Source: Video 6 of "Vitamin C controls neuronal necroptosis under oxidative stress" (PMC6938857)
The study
The authors load cultured neuronal cells with ascorbic acid (reduced vitamin C), oxidise it inside the cells with a short hydrogen peroxide treatment, and examine what happens to the cells and by which pathway.

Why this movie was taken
It follows living HN33.11 cells, a neuronal line, after treatment. The caption does not restate the treatment; the general protocol is 200 µM ascorbic acid for 36 h, then 0.5 mM hydrogen peroxide for 30 min, removed before dye loading and imaging. White: CellMask, plasma membrane. Red: MitoTracker CMXRos, mitochondria; its signal depends on membrane potential. Blue: Hoechst, nuclei. Green: phalloidin Alexa 488 in the medium, an indicator of plasma membrane integrity. Single panel, live confocal imaging with a 63x objective at 37 °C; stacks of 6 or 10 planes were acquired. Frame interval, duration and scale are not given.

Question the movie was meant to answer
How do the plasma membrane, mitochondria, nuclei and membrane integrity of these cells behave over time after the treatment?

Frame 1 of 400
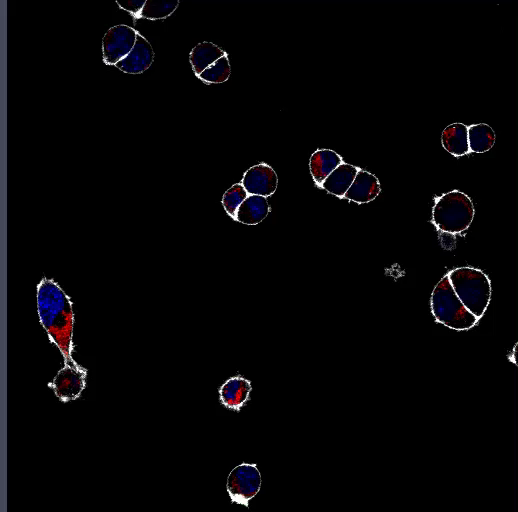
HN33.11 cells, a neuronal line, are being watched to see whether they survive oxidation of their stored vitamin C, and if not, how they fail. In neurons generally, ascorbate enters through SVCT2. Peroxide converts it to dehydroascorbate, and recycling that back consumes glutathione and NADPH, so a loaded cell may exhaust its reducing power and then its energy supply. Three compartments can report this: mitochondria hold CMXRos according to their membrane potential (though the dye also binds thiols, so its loss can lag), Hoechst shows chromatin condensation or swelling, and CellMask outlines the surface. Phalloidin cannot cross an intact membrane, so it should label cortical actin only once a cell ruptures.

At this point the cells are still sealed: CellMask traces continuous outlines and no phalloidin signal appears inside any of them. Most are rounded and sit in pairs or triplets with flat shared borders, probably sisters after division or adherent neighbours; the rounding may reflect stress or weak attachment. One elongated cell keeps a tapered process, with strongly labelled mitochondria packed between its nucleus and that process. Elsewhere CMXRos is patchy and often faint, suggesting uneven mitochondrial potential, though a thin optical plane or uneven loading could contribute. Nuclei are mostly broad, without obvious fragmentation.

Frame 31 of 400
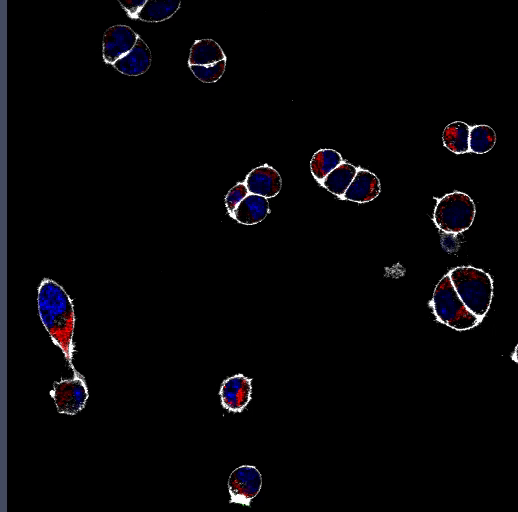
The cells are still alive and mechanically active, with no sign yet of collapse. The elongated cell and the rounded neighbour at the tip of its process are pulling apart. The broad contact has drawn out into one main strand, with fine threads visible partway through that look like retraction fibres, left where adhesions hold while the cell body withdraws. The neighbour has widened and its nucleus has come into view, probably because it shifted or rolled through the optical plane. One small pair has also turned as a unit, its shared border swinging round but staying intact, so its cells remain firmly joined.

CMXRos persists in the elongated cell and looks slightly stronger in several others, which argues against widespread mitochondrial depolarisation, though continued dye uptake or focus could contribute. Faint CellMask specks now lie beside the elongated cell's nucleus, probably endocytosed membrane. No cell interior shows phalloidin, and nuclei keep their form.

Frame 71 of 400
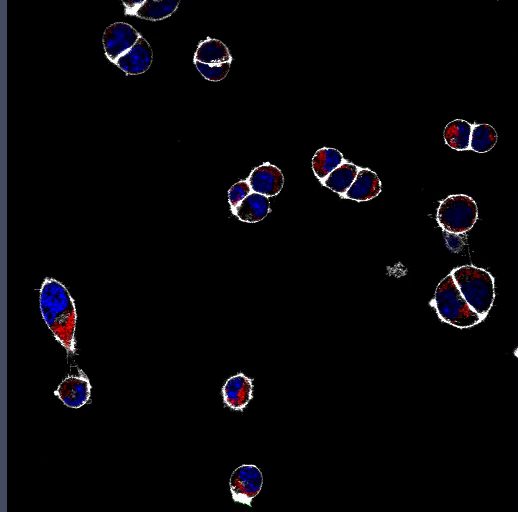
The cells are still taking in surface membrane, a sign that their trafficking machinery works. In the elongated cell, the CellMask specks have built up into a distinct cluster in the pocket between nucleus and mitochondria. That is where recycling endosomes and the Golgi usually sit, so endocytosed membrane is probably collecting there. Fainter internal CellMask has appeared in several other cells too, including one in a triplet. Vesicle uptake and transport use ATP, so energy supply has probably not failed, and the persistent CMXRos agrees.

The elongated cell and its neighbour have separated further. Their main strand has broken down into sparse threads, the process tip has become blunter, and the neighbour has contracted into a smaller, smoother sphere with a broader nuclear profile. Lost adhesion under cortical tension would explain this, though a shift in optical plane could contribute.

No cell interior shows phalloidin. A faint trace fringes the bright membrane patch on one single cell; it strengthened early and has since levelled off without entering the cell, so it probably marks actin exposed in the patch rather than rupture.

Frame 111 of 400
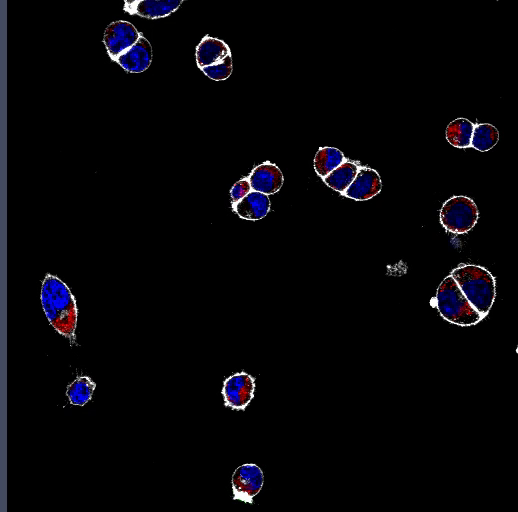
The elongated cell is losing its polarity as its process collapses into the cell body. The taper has shortened to a frayed stub, and the mitochondria that filled it have been drawn into a rounder cap behind the nucleus. Cortical actomyosin tension is probably outpulling weakened adhesions. The endosomal cluster persists, so this looks like retraction in a living cell. Its CMXRos has nevertheless begun to fall, to roughly two thirds of its early maximum, while the compact triplet, the round cell and the large pair still hold or gain signal; its mitochondria may be losing potential first, although rounding also moves them through the optical plane.

The detached neighbour has changed more. Its profile shrank steadily until the nucleus nearly filled it, while its CMXRos faded almost to nothing. Water loss with depolarisation could do this, as in early apoptosis. However, its grainy, bristly outline also fits a section nearer the cell's top or bottom, which would miss the mitochondria, and its chromatin has not clearly condensed.

Elsewhere, internal CellMask has increased in the large pair, suggesting continued uptake, and the thin thread joining that pair to the round cell above has gone. Phalloidin still enters no cell, so even the shrunken neighbour has not visibly ruptured.

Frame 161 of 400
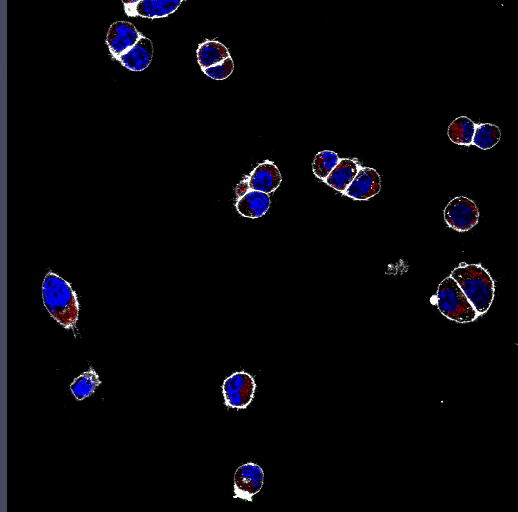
More of the cells' mitochondria are losing CMXRos while their surfaces remain sealed, and the loss is staggered. By the end of the interval the elongated cell, the lone cell beyond its detached neighbour and the linear triplet's end cell nearest the compact triplet hold about half or less of their maximum, whereas the triplet's middle cell, the large pair and the small upper pair have dimmed little. Bleaching of a partly thiol-bound dye acts on all cells together, so by itself it explains this timing poorly; potential may be falling earlier in some cells, though dye uptake and focus also differ.

The detached neighbour is active rather than inert. Its membrane bulges change shape and then gather on one side, while its nucleus shifts to the other and turns from round to oval without shrinking. Cortical contraction with local membrane detachment probably drives this blebbing, and the chromatin gives no sign of apoptosis.

In the pair beside the group at the field's edge, one cell's free side lifts into a low, thin-walled bulge clear of the nucleus, perhaps the first loosening of membrane from cortex. CellMask forms bright spots in the round cell, linear triplet and large pair, probably endosomes still accumulating membrane. No cell interior shows phalloidin.

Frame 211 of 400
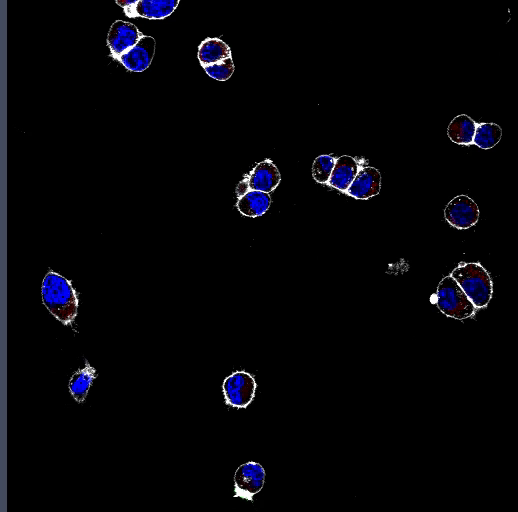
The cells stay sealed and motile while their CMXRos signal falls further and smooth domes begin to form. Most cells drop to between a fifth and a half of their level at the start of the interval, a gradual and fairly parallel decline that bleaching or a slow common fall in potential could produce. Sudden mitochondrial permeability opening, which usually strikes cells at different times, is not seen. The small upper pair loses only about a quarter, so the cause may not be fully shared; CMXRos alone cannot decide.

The detached neighbour extends a tapered spike toward its former partner, then draws it back into a ruffled patch. A faint membrane-bound bulge meanwhile opens at its opposite end, and its nucleus narrows. Cytoplasm is probably being pushed about by cortical contraction, so the cell keeps some usable ATP despite showing almost no CMXRos.

On the linear triplet, a small hollow bleb swells, then crumples into a fuzzy tuft, as blebs do when actin reassembles beneath them, though it may have burst or left focus. The middle cell beside it raises a smooth, nucleus-free cap that does not retract, and the bulge on the pair beside the edge group enlarges while its partner's free margin starts to lift. Membrane is probably leaving a weakening cortex there. No interior gains phalloidin, and no nucleus fragments.

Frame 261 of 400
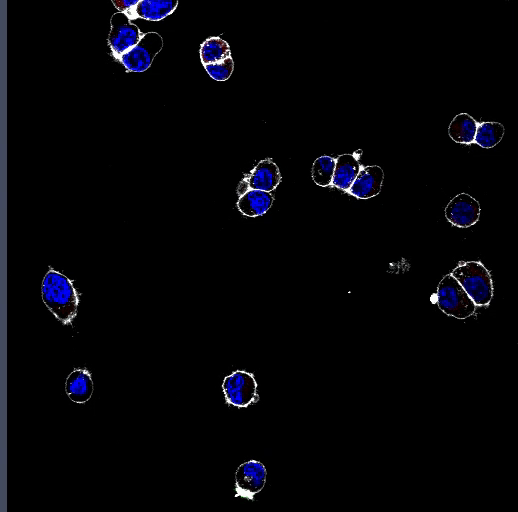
The cells are moving from contraction towards swelling while their membranes still exclude phalloidin. In the pair beside the group at the field's edge, the bulge on one cell enlarges steadily and its partner raises a similar dome from about midway through the interval. Both are smooth, thin-walled and free of nucleus or CMXRos, and neither retracts. Membrane has probably come away from a weakened cortex and filled with fluid, as in oncotic or necrotic injury in other cells, perhaps because failing ion pumps admit sodium and water.

The detached neighbour loses its taper and ruffles early, inflating into a rounded, smooth-edged body around a still compact nucleus. Its cortical contraction has probably weakened. The linear triplet's tuft opens into a hollow bleb again, while the cell beyond the neighbour forms a small new one late.

CMXRos is now barely visible in most cells, yet it persists in the small upper pair. That unevenness weakens the bleaching-only explanation, although starting label and focal plane also differ.

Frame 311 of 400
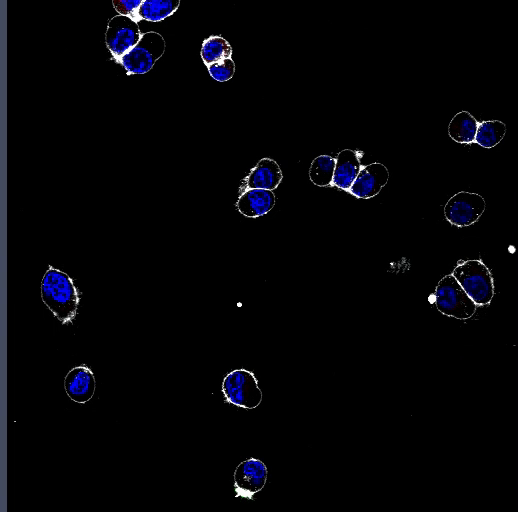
Swelling is now spreading through the population, and the membranes still hold. In the lone cell beyond the detached neighbour, the small bleb inflates early into a clear sphere on a narrow neck. The neck then widens until bleb and cell body form one broad bulge, probably because the membrane peels progressively from a weakening cortex as water enters. The end cell of the linear triplet raises a similar thin-walled dome, the isolated round cell bulges to one side, and the edge pair's first bulge loses its constricted base. None retracts, which fits failing ion pumps and cortical repair, perhaps from ATP shortage.

The detached neighbour enlarges slightly and its nucleus widens by about an eighth, so its earlier narrowing was probably not committed apoptotic condensation. The elongated cell barely changes and keeps its surface spikes, showing uneven vulnerability.

CMXRos is nearly gone except in the upper cell of the small pair and the group at the field's edge. Hoechst also stays strong or still rises in those same cells, so focus or dye loading may account for part of their lasting signal. Phalloidin enters no cell, so this looks like pre-lytic swelling.

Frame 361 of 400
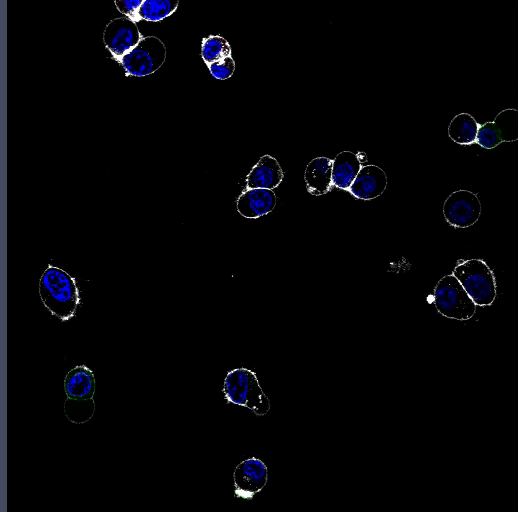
The first cells are now losing their membrane barrier, so for them swelling has passed into lysis. In the outer cell of the pair above the isolated round cell, a dome balloons outward before phalloidin is evident. Phalloidin then appears at the cell edge and spreads through the cytoplasm as the nucleus becomes smaller and rounder. The detached neighbour raises a small bleb that soon disappears; its nucleus then swells abruptly, by about half, as phalloidin first enters and a large, clear bleb emerges at the opposite end, and afterwards the nucleus partly shrinks back. Water and ions probably reach the nucleus as the barrier fails. In both cells phalloidin labels the body far more than the bleb, which supports the idea that these blebs are membrane lifted off an actin cortex. Neither nucleus fragments, favouring oncotic, necrosis-like death.

Other cells show no clear phalloidin inside. The isolated round cell becomes nearly spherical, and bulges in the edge pair and linear triplet merge into their cell bodies, as continued water entry would produce. The lone cell's bulge crumples at its tip and gathers CellMask spots, then a thin-walled bleb pushes out beyond them; its section keeps enlarging, so swelling continues while the membrane folds. The triplet's opposite end cell also ruffles and accumulates internal CellMask.

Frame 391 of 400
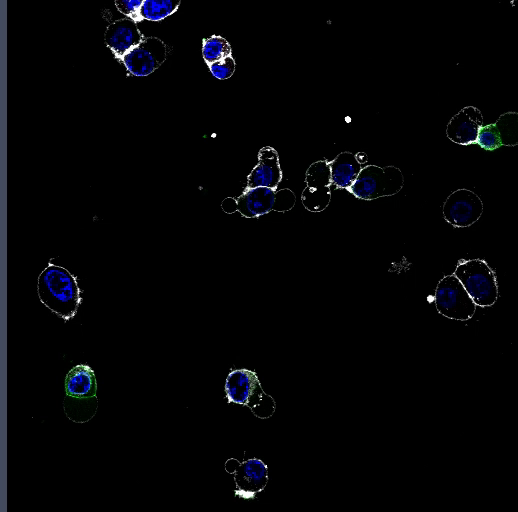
Membrane failure is now spreading, and the cells that lysed first are filling with phalloidin. In the detached neighbour and the outer cell of the pair above the round cell, the signal climbs steadily as dye reaches more actin, several-fold over the interval. In the neighbour it marks a sharp line across the bleb's base, while the bleb itself stays dim. This is strong evidence that the old cortex stayed behind as the membrane lifted away.

The lone cell is failing too: grainy CellMask with a fainter phalloidin signal builds beside its nucleus, probably as dye leaks in and stains internal membranes, while its thin-walled bleb keeps growing.

The two cells still in view of the compact triplet taper and bud, then balloon late; one carries two clear blebs and faint phalloidin. Both end cells of the linear triplet bleb, one with faint phalloidin. At the end, the lysed cell's partner throws out a grainy bulge while its interior still excludes phalloidin, the domes of the edge pair fray, and the single cell with the membrane patch raises a small bleb.

The elongated cell, large pair and small upper pair remain sealed. Nuclei shrink or persist without fragmenting, again favouring necrosis-like lysis; Hoechst fades in most cells, sealed ones included, so that fading alone does not report chromatin breakdown.

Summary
These neuronal cells lose CMXRos signal first, then control of surface and volume, and finally, in some, their membrane barrier. Up to about frame 111 they behave as living cells: the elongated cell retracts its process, contacts rearrange, and CellMask collects inside, probably in endosomes. CMXRos loss is staggered: it begins in the elongated and lone cells before frame 111, reaches most cells between about frames 140 and 210, and leaves little signal in most by frame 261. This is consistent with mitochondrial depolarisation, though bleaching contributes an unknown share. Around frame 211 the detached neighbour still extends and withdraws a spike, so some ATP probably remains. Thin-walled domes start in the pair beside the edge group by frame 161 and on the linear triplet by frame 211; they then enlarge and spread, and by frame 311 most do not retract. Failing ion pumps probably admit water while a weakened cortex lets membrane peel away. Phalloidin first enters two cells at about frame 351. By frame 391 it is strong in those two and fainter in several others. Chromatin does not visibly fragment, which favours oncotic, necrosis-like death.

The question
The movie answers the question partly. The membrane and integrity answer is clear: outlines stay sealed while the first domes form (161–261), swell into persistent blebs (261–341), then admit phalloidin (351–391), unevenly between cells. The elongated cell, large pair and small upper pair still exclude it at the end. Nuclei remain unfragmented; the detached neighbour's swells briefly as phalloidin enters, and those of the brightest lysed cells are compact at the end. The mitochondrial answer is weaker. CMXRos falls before lysis, but bleaching, dye loading and focus also affect it, and the illuminated dye can itself depolarise mitochondria [PMC6009383]. In the companion long N2a movie, cells that admit phalloidin first lose nearly all CMXRos while several unlysed cells keep a visible share, which supports a real loss before lysis in that line. The movie's caption calls the process necroptosis, but no dye here reports that pathway. Without a control in this movie, the changes cannot be assigned to oxidised vitamin C, and without a frame interval, rates are unknown. The file order and caption point to HN33.11 cells, but the cell type is not fully certain.

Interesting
First, phalloidin draws a sharp line across the bleb base in the detached neighbour (frame 391) while the bleb stays dim. The old cortex probably remained after the membrane lifted off and no new cortex formed. I am fairly confident; imaging LifeAct and phospho-ezrin before rupture would test it.

Second, blebs grow mainly from free surfaces, while shared borders stay strongly labelled and closed, and in the pair above the round cell one partner fills with phalloidin while the other blebs without it. Adhesion may reinforce the membrane, and neighbours may fail independently. Confidence is moderate for the pattern and low for the cause; compare dissociated cells and cadherin-blocked pairs, scoring bleb sites in 3D.

Third, early CMXRos loss does not by itself predict rupture. The two cells that lyse first had lost half their signal by about frame 141, but so had the elongated cell, which neither blebs nor lyses. The small upper pair keeps CMXRos longest and swells little, though its Hoechst also keeps rising, so focus or loading may contribute. Something beyond mitochondrial potential, perhaps the strength of the cortex, may set when a cell ruptures. Confidence is low, given few cells; an ATP sensor with reversible TMRM, followed cell by cell, would test it.

